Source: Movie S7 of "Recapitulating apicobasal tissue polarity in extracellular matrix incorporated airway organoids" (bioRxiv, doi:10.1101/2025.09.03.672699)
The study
The authors combine human bronchial epithelial cells with microparticles of decellularized human airway matrix to make organoids whose apical, ciliated surface faces outward. They test cell composition, ciliary function and whether the organoids can be frozen and thawed.

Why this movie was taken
Movies S7-10 belong to the cryopreservation experiment, which compares organoids before freezing with organoids 1, 3 and 7 days after thawing. S7 has no caption; from its order it is probably the pre-freeze condition, but this is not confirmed. Mature organoids (day 21-28 of culture) lie in a flat-bottom well in medium with HEPES, without hydrogel. Single brightfield field, no fluorescent marker. Coloured lines are computer-tracked paths of individual organoids; the colours have no other stated meaning. Recorded at 5 frames per second according to the methods; the file has 300 frames and the printed clock runs from 00:01 to 05:00 (min:s). The scale bar is unlabelled; the matching figure panel gives 500 µm, but it is unsure whether this applies here.

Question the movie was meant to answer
Do the organoids in this condition move across the flat surface, and if so, how?

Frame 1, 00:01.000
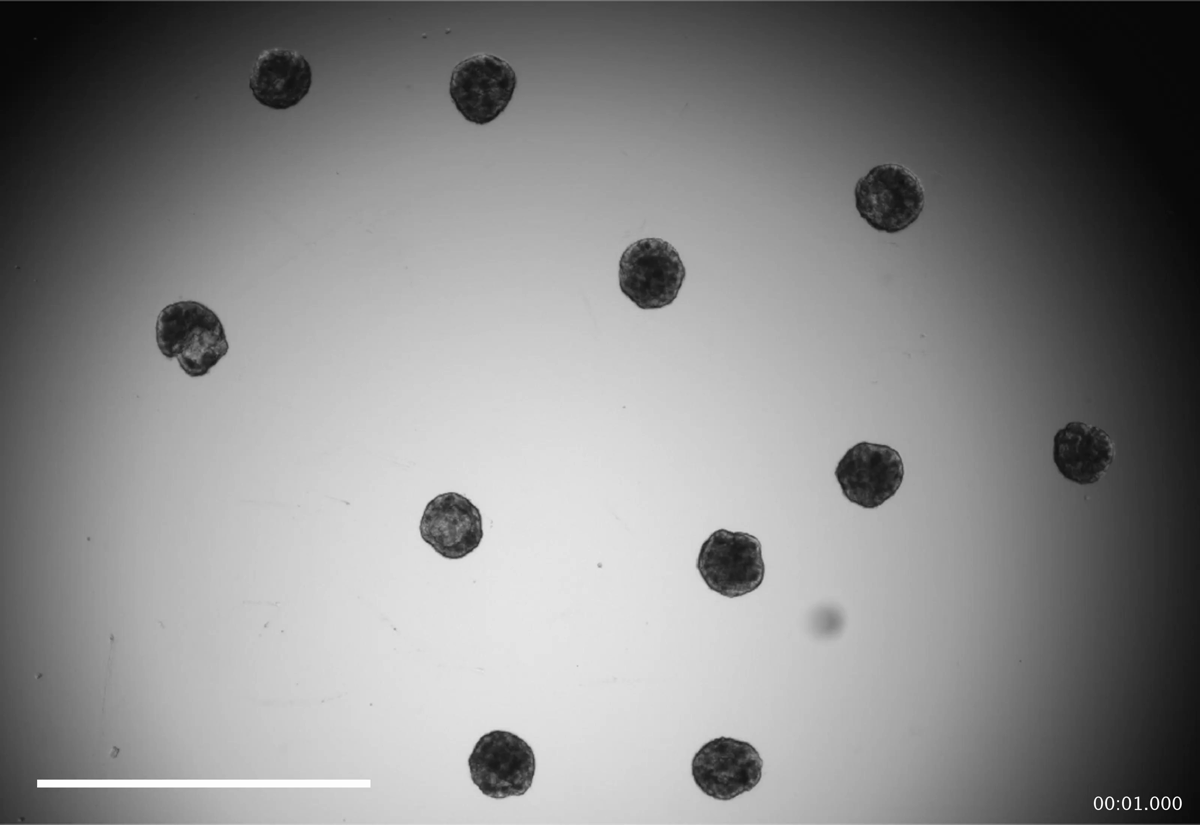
Each organoid is a small ball of human bronchial epithelium built with particles of airway matrix, its ciliated apical surface facing the medium. In the airway, basal cells renew such an epithelium, secretory cells make mucus, and multiciliated cells use dynein-driven beating, typically several to over ten strokes per second, to move fluid along the surface. Here the tissue is loose and curved outward, so the same beating should push the organoid itself. Evenly spread or poorly aligned cilia would largely cancel, whereas patchy or coordinated cilia could leave a net thrust, a torque, or both. Movement across the well therefore tests ciliary function at the level of the whole organoid, probably here as the pre-freeze reference.

Eleven organoids now lie apart, with no visible contacts that would hold them together. Most are compact and dense with a continuous, smooth to gently scalloped edge, consistent with an intact epithelial covering. One is deeply notched with a paler lobe, and another has a paler interior, so their shape or internal packing differs; such asymmetry could bias their motion. Individual cilia are too small to see at this magnification, and no tracks have been drawn yet, so this frame cannot show whether they are beating or propelling anything.

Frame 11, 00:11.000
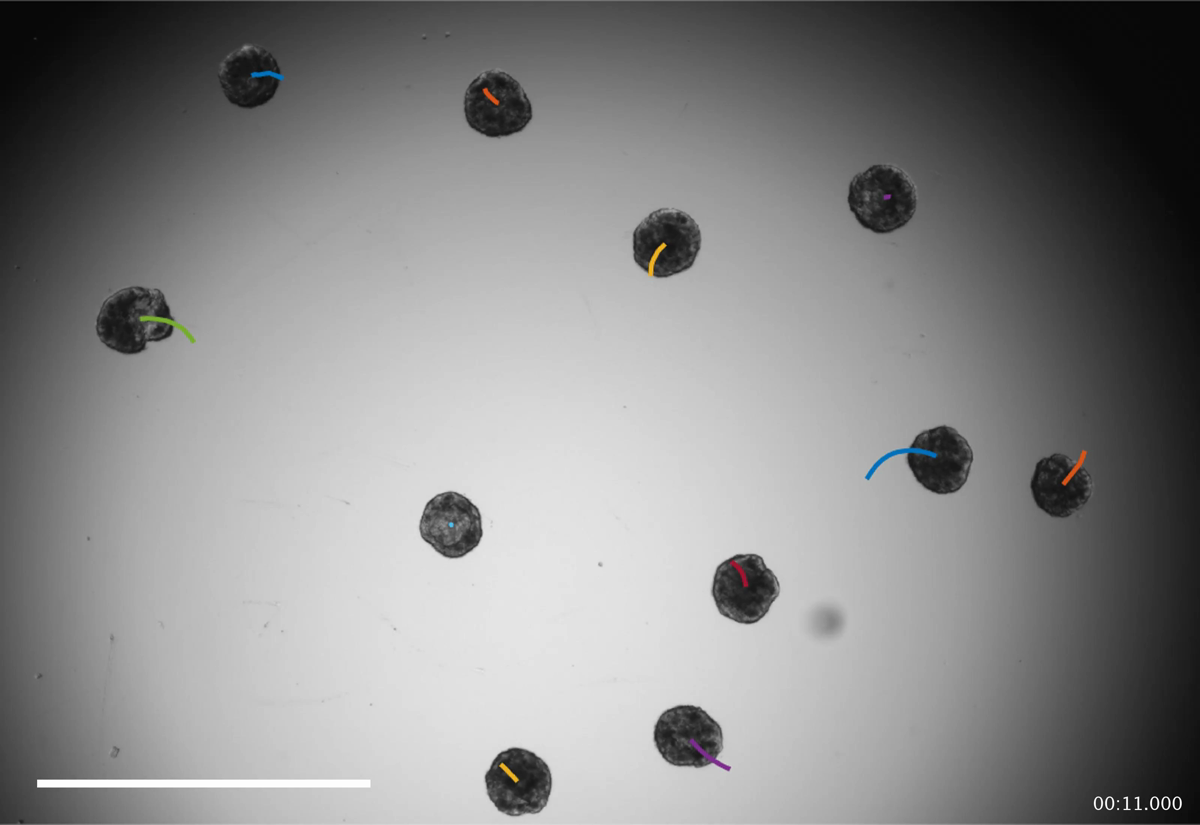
The organoids are now propelling themselves, and probably each does so with its own cilia. Nine of the eleven travel steadily from the start, the fastest covering about one body diameter in ten clock seconds. Crawling cannot explain this: bronchial epithelial cells in a wound assay move at roughly 40-50 µm per hour [PMC8312598], so one body diameter would take them on the order of hours. A shared current is also unlikely, because headings differ and the two organoids at the right-hand side move toward each other.

Several paths bend, some clockwise and others counterclockwise. The notched organoid explains this best: its notch swings counterclockwise as its path turns the same way. Thrust fixed to a body that is also rotating would trace such an arc, so its cilia probably leave both a net force and a torque.

One organoid barely shifts and the one with the paler interior stays put. Their cilia may be sparse, inactive or mutually cancelling, or the organoids may be stuck to the plastic; the frames cannot separate these.

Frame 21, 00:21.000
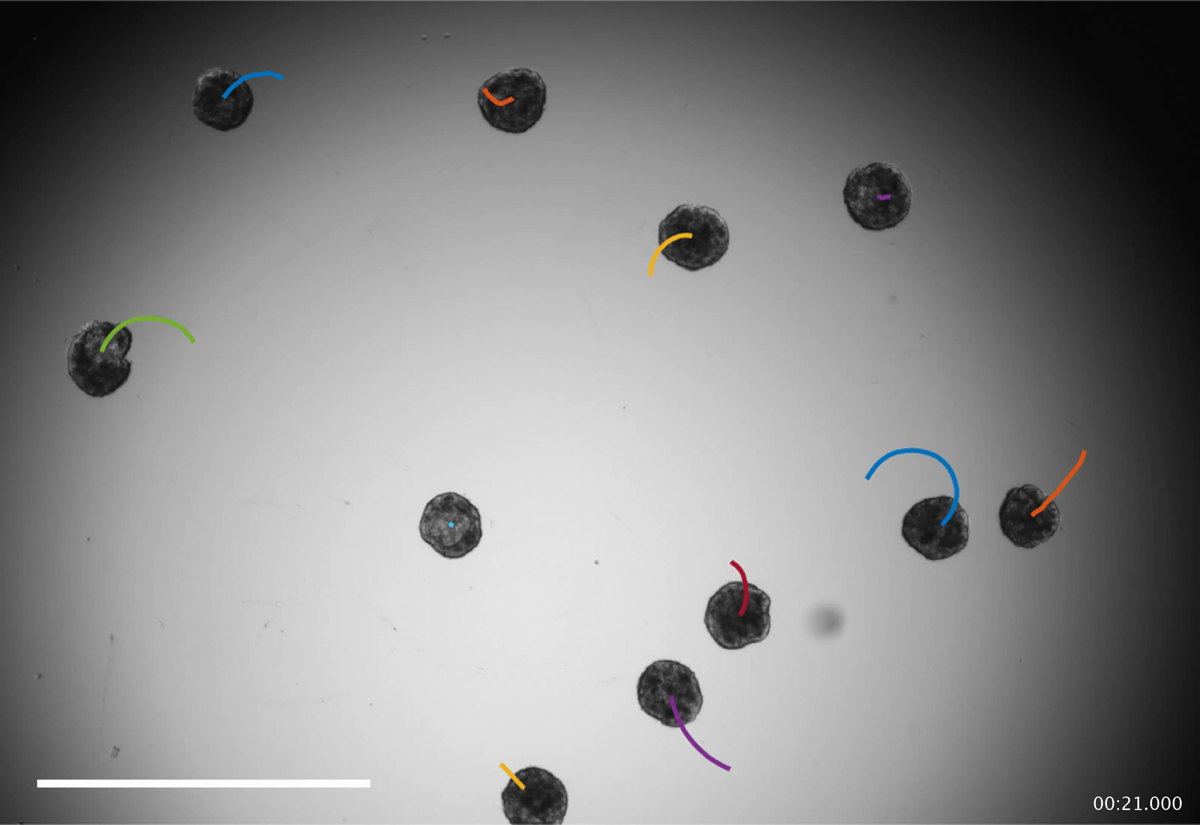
The organoids keep the turning sense they began with, so the ciliary pattern that drives each one is probably stable over these seconds. The fastest has now swung clockwise through more than a half-turn on a tight arc, while the notched one keeps arcing counterclockwise with its notch rotating the same way. A shallowly dented neighbour gives a second case: its dent shifts clockwise as its path bends clockwise, supporting thrust fixed to a rotating body. At least four organoids curve clockwise and three counterclockwise, so neither a common swirl in the medium nor one fixed handedness fits. Unequal or offset ciliated patches could set each sense.

The converging right-hand pair draws close but shows no contact. The faster one turns away along its existing arc, so its own torque suffices, although a weak hydrodynamic influence cannot be excluded.

Another moves nearly straight and is leaving the field, suggesting little net torque. The slow organoid creeps slightly, and the paler one remains still.

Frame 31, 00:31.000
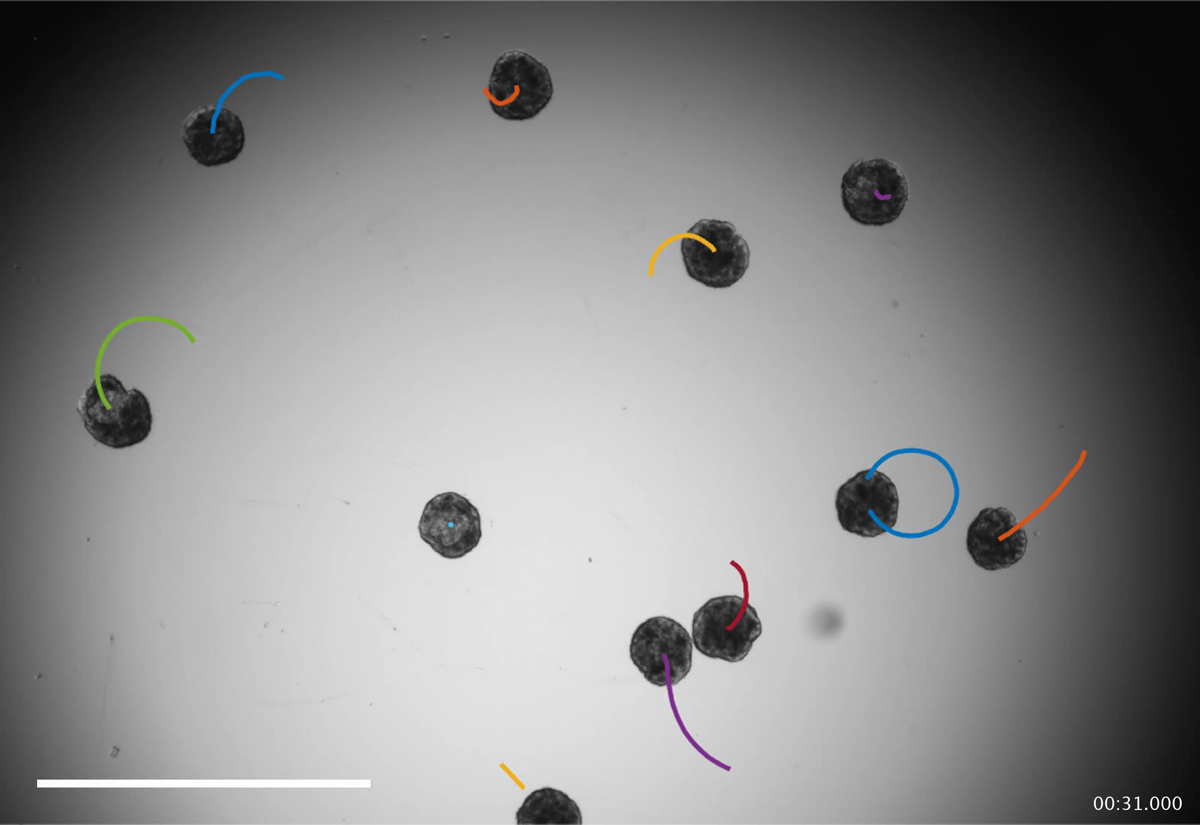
The fastest organoid is running a nearly closed clockwise loop, so its cilia are holding thrust and torque in an almost constant ratio. It covers roughly 300 degrees in 30 clock seconds, on a circle less than two body diameters wide and without slowing. Such circling keeps it local: it moves constantly but gains little net distance. The notched organoid supports the same mechanism, its notch swinging counterclockwise from its side to its upper edge by about as much as its path turns.

The dented organoid and its neighbour below have come almost edge to edge. The dented one falls from its steady pace almost to a halt, while the other keeps its pace until the last second or two and then slows as well. Fluid resisting being squeezed from the narrowing gap, interacting ciliary flows or first contact could each do this. Neither contact nor adhesion can be confirmed yet.

The slow organoid's track now begins to hook, suggesting weak propulsion rather than complete attachment. The paler one neither travels nor visibly turns, so any ciliary torque is also ineffective there.

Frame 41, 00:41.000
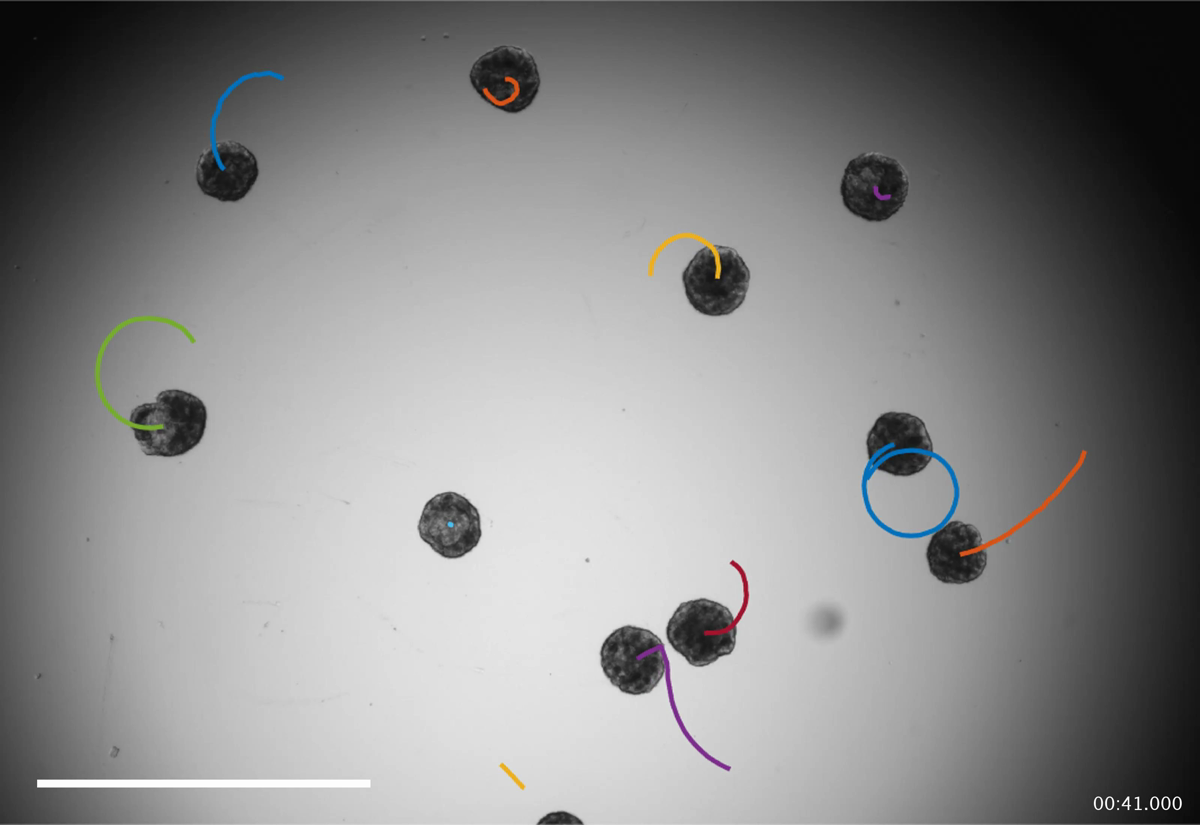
The close pair now shows one organoid's motion overriding another's, and how. The dented organoid continues its clockwise arc, now heading toward its neighbour. The neighbour, which had been turning gently clockwise, kinks sharply the other way and travels ahead of it at a similar pace. Its body hardly turns in the plane of the well, by less than about 10 degrees, yet within a few seconds its outline becomes rounder and a different pattern of dark patches faces the viewer. It has therefore rolled over as the two touch, probably tipped by the dented organoid's push, so that other cilia now face the plastic. The pair shift together without clear evidence of adhesion.

The fastest organoid completes its loop in about 35 clock seconds and begins another, offset slightly outward. Its ciliary drive therefore persists through a full turn, but the balance or surroundings are not perfectly constant. Its right-hand neighbour has moved onto the far side of that circle, so their flows might already interact weakly.

The notched organoid's notch still rotates with its path. The uppermost organoid traces a counterclockwise hook smaller than its body, suggesting torque outweighs thrust. The paler one remains still.

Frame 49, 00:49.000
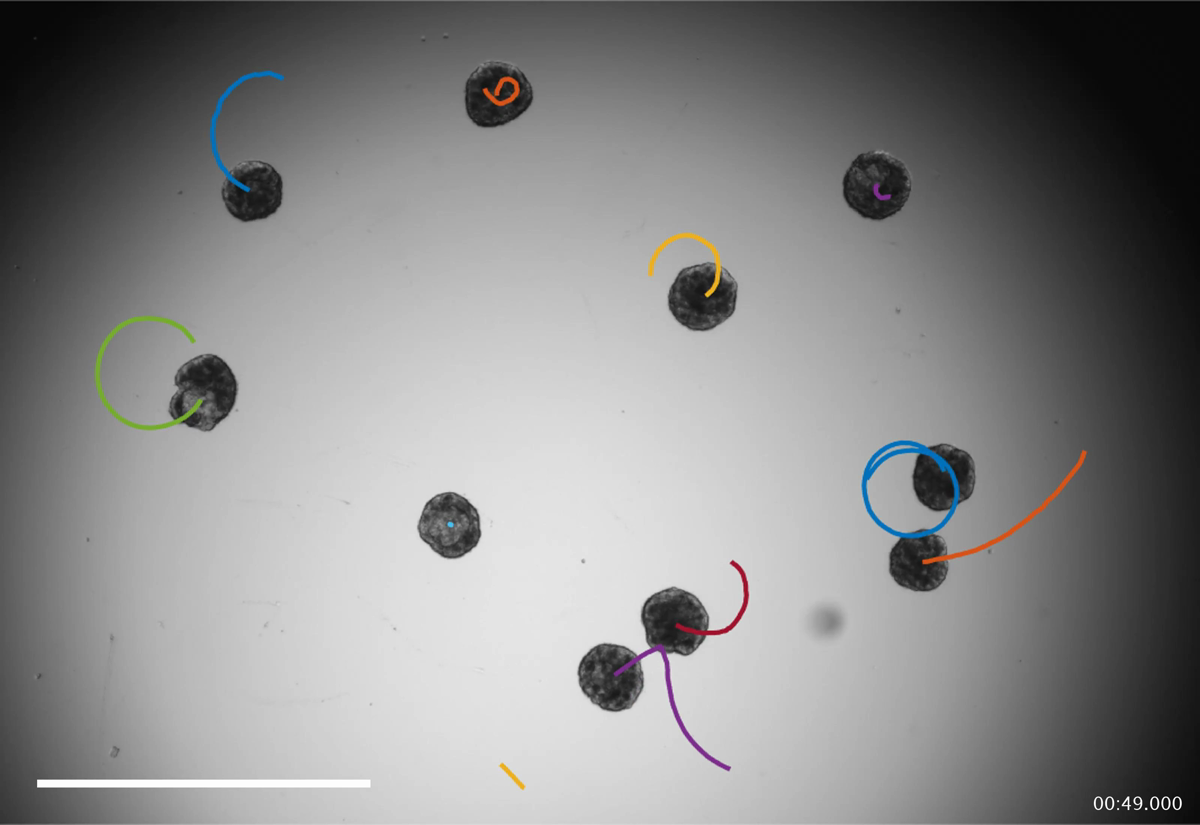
The close pair is separating, so their meeting was a passing encounter and not adhesion or fusion. The dented organoid keeps bending clockwise and now swings across behind its neighbour, while the neighbour holds its deflected heading at nearly its earlier pace and the gap between them widens. Continued pushing therefore explains less of its motion now. The face it rolled onto stays up, with the same surface pattern, and its body no longer spins clockwise as it did before contact. The roll probably brought cilia with a different thrust direction and little torque against the plastic, although flow from the dented organoid may still contribute.

The fastest organoid is well into its second clockwise loop, and its right-hand neighbour has crossed to the underside of that loop, so the two are converging. Neither has visibly changed course, which suggests that any fluid coupling across the gap is still weak.

The notched organoid has nearly closed its own wider loop, its notch again turning counterclockwise with its path. The uppermost organoid's hook has become a small loop narrower than its body, strengthening the case for dominant torque. The paler one remains still.

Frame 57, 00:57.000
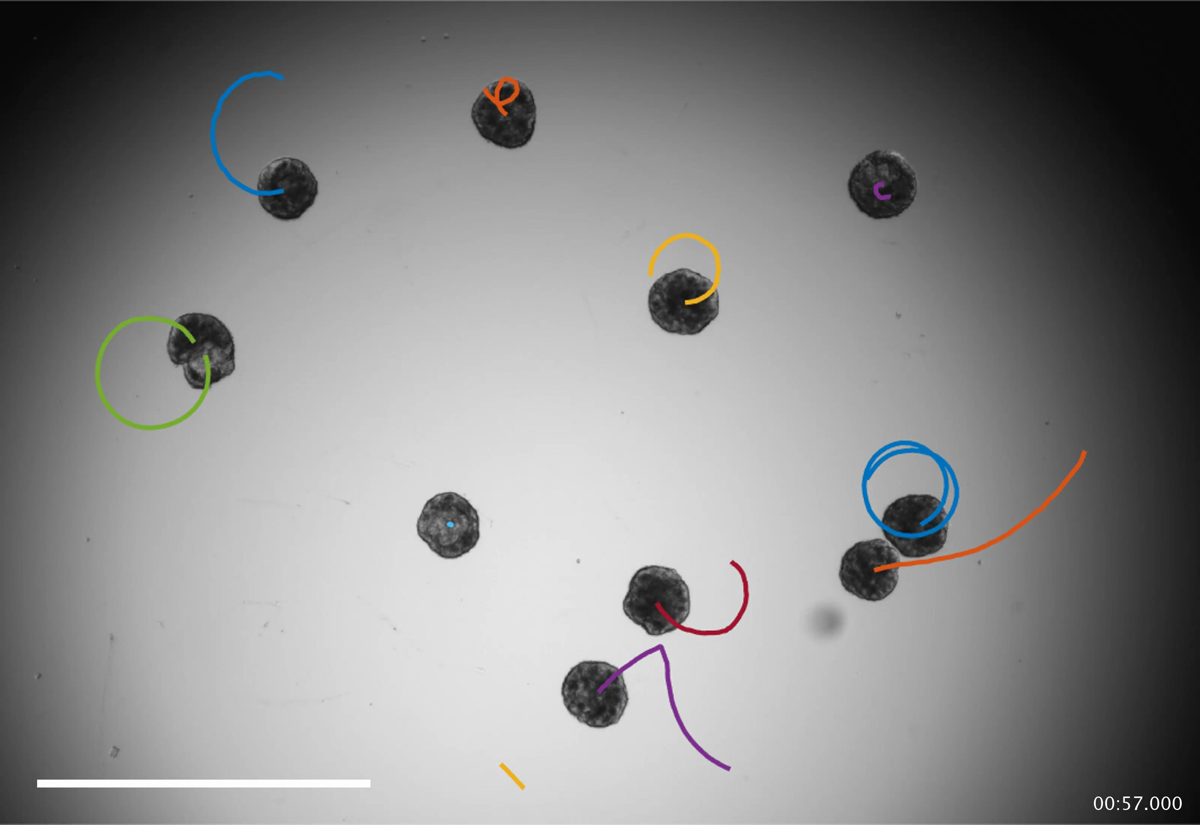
The fastest organoid is now disturbing a second neighbour, so encounters recur as these circling swimmers sweep their surroundings. It comes around its second clockwise loop until the two lie almost edge to edge. The neighbour then speeds up to nearly twice its solo pace ahead of it and tips slightly away, against its own gentle clockwise curve. Steady ciliary thrust and torque would not predict this, so a push by contact or through the fluid between them is likely. The fast organoid barely slows.

In the earlier pair, the dented organoid has continued its clockwise turn away and clear medium now separates the two. Its former neighbour slows only slightly and does not resume clockwise bending; its body has almost stopped spinning. Pushing may have added a little to its earlier motion, but the face it rolled onto evidently drives it alone, with little torque.

The uppermost organoid leaves its tiny loop along a straighter course, so its torque no longer dominates so strongly. The notched one has almost closed its circle, its notch still rotating counterclockwise with it.

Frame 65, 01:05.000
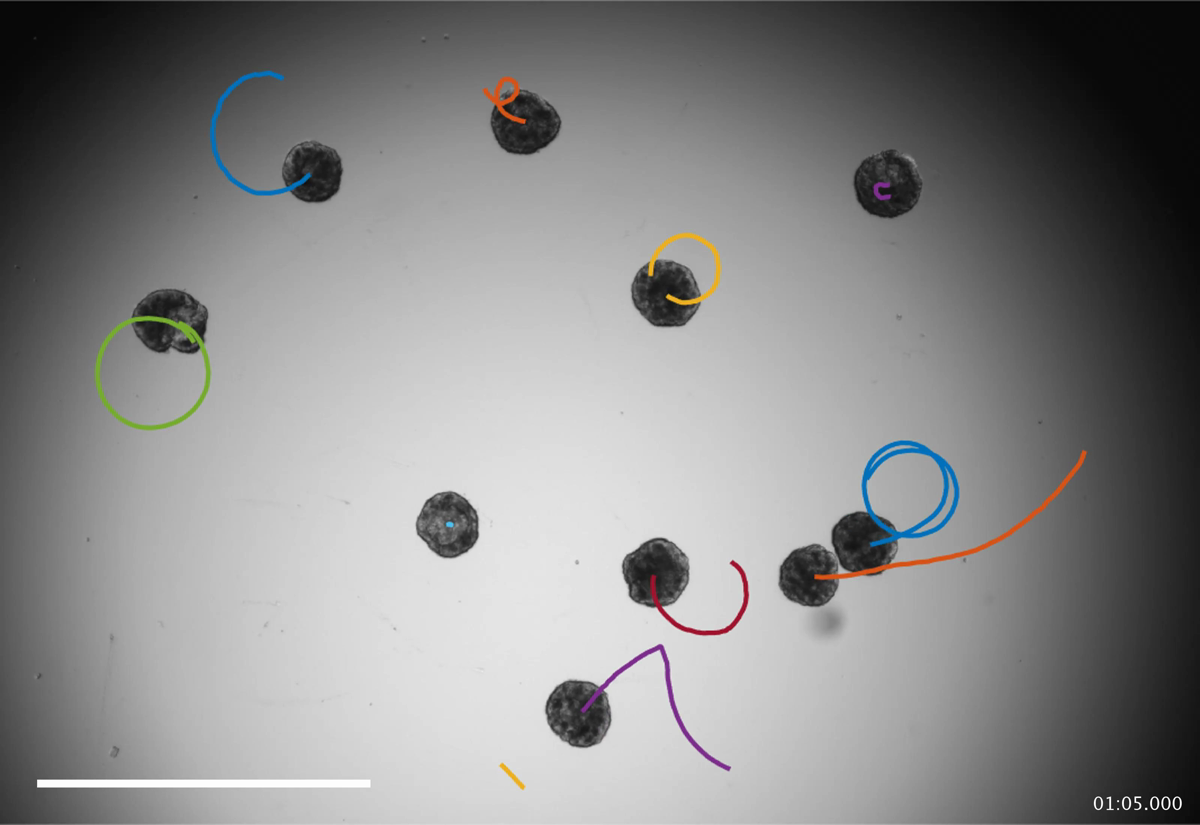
The encounter has now redirected the fastest organoid too. It would normally swing through most of a quarter-turn in this time, back up into its loop. Instead its body turns only about 25 degrees, and it leaves the circle and runs nearly straight behind its neighbour, only modestly slower than before. The neighbour moves well above its earlier solo pace, so the fast organoid's cilia are probably driving both. The two stay about one body diameter apart, centre to centre, while their shared axis turns slightly clockwise. Contact, sticky mucus or a thin fluid film could each resist its turning; the frames cannot separate these.

The dented organoid's former neighbour now runs almost straight through clear medium at a steady pace, although it circled clockwise before the encounter. The same rolled-over face still points up and its body does not spin, so the change in course outlasts the push and probably comes from the different cilia that now face the plastic.

The notched organoid closes its loop in about a minute, its notch still turning counterclockwise, so slower circlers also keep a stable drive. The paler one remains still.

